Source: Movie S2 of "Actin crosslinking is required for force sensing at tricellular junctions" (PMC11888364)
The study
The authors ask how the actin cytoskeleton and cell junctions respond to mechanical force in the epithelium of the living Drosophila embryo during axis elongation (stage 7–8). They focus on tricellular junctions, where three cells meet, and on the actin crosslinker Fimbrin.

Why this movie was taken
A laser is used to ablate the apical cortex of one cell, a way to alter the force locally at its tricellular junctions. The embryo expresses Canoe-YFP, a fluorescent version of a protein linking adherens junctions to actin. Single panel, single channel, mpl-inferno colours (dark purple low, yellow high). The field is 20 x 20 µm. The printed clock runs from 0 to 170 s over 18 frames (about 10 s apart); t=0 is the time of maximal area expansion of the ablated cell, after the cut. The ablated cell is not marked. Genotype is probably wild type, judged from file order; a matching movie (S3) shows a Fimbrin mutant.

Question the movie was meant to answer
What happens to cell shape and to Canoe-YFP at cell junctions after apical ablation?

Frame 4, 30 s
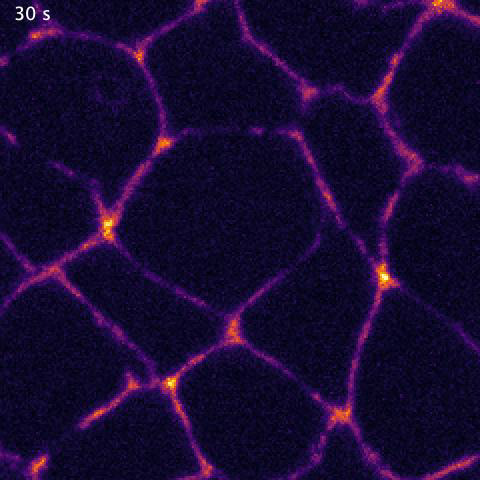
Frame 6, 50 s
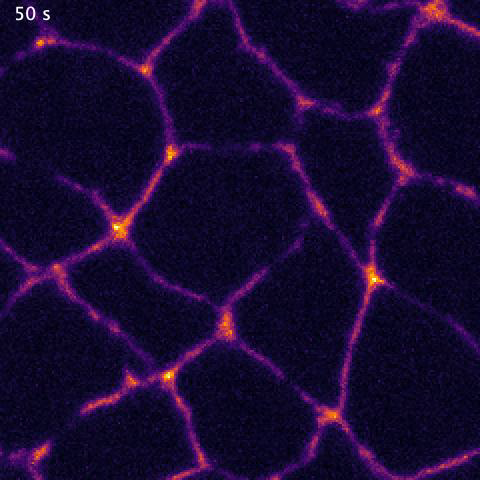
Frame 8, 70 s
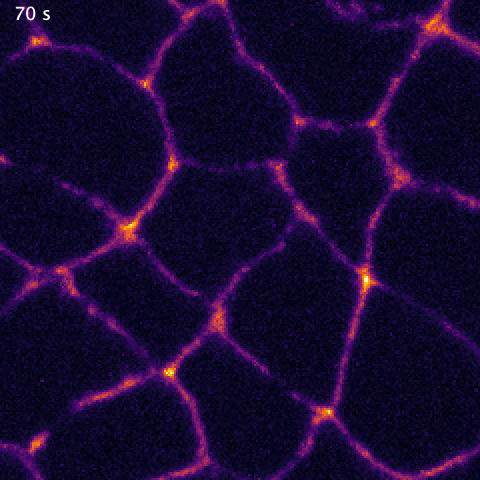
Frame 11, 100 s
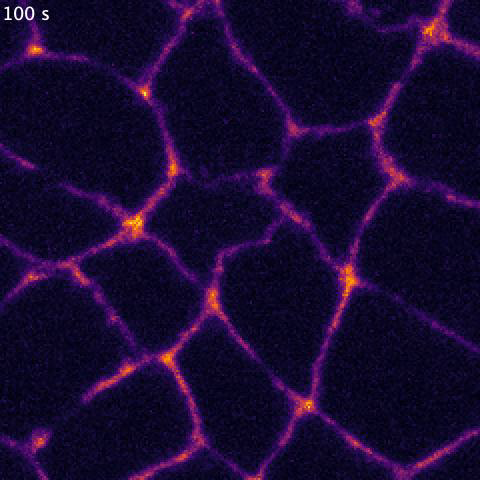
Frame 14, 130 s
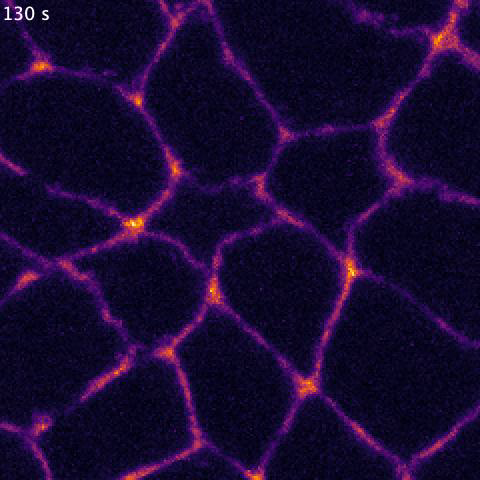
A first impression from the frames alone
The edge bends where its Canoe runs out, and the bend smooths out as Canoe fills in. Frames: in the close-ups the lower-right edge has a Canoe-bearing segment that fades shortly before the right corner. From about 50 to 100 s the sharp bend sits close to that fade point. By 120-130 s the last segment carries a continuous signal and the edge is a smooth arc. The notes describe the kink and the gap separately, not their shared position and timing. Inference: the Canoe-poor segment may be a weakly actin-coupled hinge, so the edge folds there until coupling returns. Alternatives are a corner lying below the focal plane, local bleaching by the cut, or a membrane fold that changes both shape and apparent intensity.

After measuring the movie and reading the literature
A wounded cell's border briefly kinks while shortening
As one wounded cell shrinks, one of its borders kinks for about a minute and a half and then loses the kink, but the kink is not at the place where the junction protein Canoe is weakest and the cell's other borders follow no shared rule, so a Canoe-poor hinge is not supported.

Missing first: no movie carries Canoe with a membrane marker, the z-stacks are not available, and there is one wild-type Canoe ablation movie. The cause of the bend cannot be tested here.

What is seen, on one edge of one cell. The lower-right border kinks by 20-33° from 30 to 90 s, peaks at 38° at 100 s, and is down to 14° by 130 s. It also carries a real Canoe gap, 22-34 units at 40-50 s against about 390-450 near the bottom vertex. The gap fills with time.

The claimed shared position holds only in part. At 40-80 s the dimmest point is 0.8-1.5 µm from the kink. At 90-110 s it is 0.4-0.5 µm away, close to the resolution of the bend measurement. A milder fall begins at the kink at 40-80 s, disappears at 90-110 s when the kink is sharpest, and returns as it flattens. That order is not what a hinge restored by Canoe predicts. Nor does the edge become simply smooth: a second bend near the bottom vertex remains.

Other edges do not give a rule. The upper edge often bends at its dimmest part, which favours the hinge, but keeps a 38-41° bend in frames 13-18 while its signal rises. The lower-left edge bends at dim points in two early frames and at bright ones later. I also tested the opposite idea, that kinks mark Canoe peaks: 12 of 12 frames on this edge, but 0, 5 and 4 of 12 on three others. I therefore drop it as a finding.

All four traced edges, including a neighbour's non-ablated one, gain path/chord length as they shorten, and in Movie S6 a membrane marker also shows bending. Ordinary bending during contraction is the simplest account; it is an inference, and a tilted or folded contact remains possible.

Figure 3J appears to show this cell mirrored, with a continuous edge before the cut, so the gap probably follows the ablation. Uniform stretch is too small to make it, and it deepens after t = 0. Summed signal is steady on this edge only, so compaction is not a general explanation of fill-in.

The paper plots tricellular intensity and area, not edge shape. Ruffling from excess junction length during contraction is known in the amnioserosa (PMC6291457). The hinge idea is not supported; little is left as new.

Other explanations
Canoe-poor hinge (about 10%). For: signal falls beyond the kink in frames 5-9; the minimum is within about 0.5 µm at frames 10-12; kink signal is below or near the edge mean (0.75-1.06) in frames 5-12; on the upper edge the strongest bend is dim in frames 10-14 (6th-13th percentile), with negative curvature-intensity correlation at P about 0.00-0.02 in frames 10-12 and 16; lower-left is the same in frames 6-7. Against: the gap is 0.8-1.5 µm off in frames 5-9; no fall beyond the kink in frames 10-12; the upper edge keeps a 38-41° bend in frames 13-18 as its mean signal rises from about 106-120 to about 157-167; lower-left bends at bright points in frames 11-13 and 17-18. No significant negative correlation on this edge (lowest P = 0.11).
Canoe spot marks the kink (about 4%). For: nearest local peak within 0.25 µm in 12 of 12 frames (4-15), 35% expected by chance per frame. Against: those frames follow one spot, so this is one event; the other edges give 0 of 12, 5 of 12 and 4 of 12 (chance 26-31%), so 1 of 4 edges; frames 2-3 miss by about 0.6 µm; the spot is a local peak, not a bright point of the edge.
Tilted or folded contact in the projection (about 20%): not excluded. Likely ten planes at 0.5 µm are maximum-projected, which makes plain loss of focus unlikely but can brighten or blur folds. Line widths are mostly 0.29-0.42 µm beyond the kink, with an outlier of 0.68 in frame 12.
Laser bleaching shaping the gap (about 11% as main cause of the pattern): not separable; the deepening after t = 0 argues against a single bleach, and it does not explain the kink.

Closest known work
Nearest: PMC6291457 (opened, passages), amnioserosa contraction: excess junction length gives ruffled junctions, ruffling enhances junction removal, stretch lowers E-cadherin density. Same: edges bend when area shrinks faster than junction length. Different: tissue, 110 min rather than 3, E-cadherin not Canoe, no wound.
PMC11175506 (opened, passages): histoblast junctions buckle as apical area shrinks and junctions grow; softer, cytoskeleton-depleted junctions suggested. Different: growth-driven, hours, no Canoe gap.
PMC11888364 (source, opened): tricellular recruitment only.
PMC11482809 and PMC11827635 (abstract only): afadin strengthens cadherin-catenin binding to actin in vitro.
Left as new: only the description of one edge's kink and uneven Canoe after apical ablation.

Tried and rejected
Withdrawn from my first version: that the kink sits on a bright Canoe spot as a finding (1 of 4 edges, 0 of 12 on the upper edge); that late fill-in is mainly compaction (1 of 4 edges); that the edge straightens by losing slack (path/chord stays 1.22); that stretch dilution explains the gap. Lower-left traces in frames 1-3 took a wrong route (13 µm) and are discarded. A check output was truncated; checks replace it. The upper-edge correlation favours the hinge in some frames and is kept among the rivals. S1 E-cadherin left edge has a lasting gap, but its shape inside the gap is invisible.

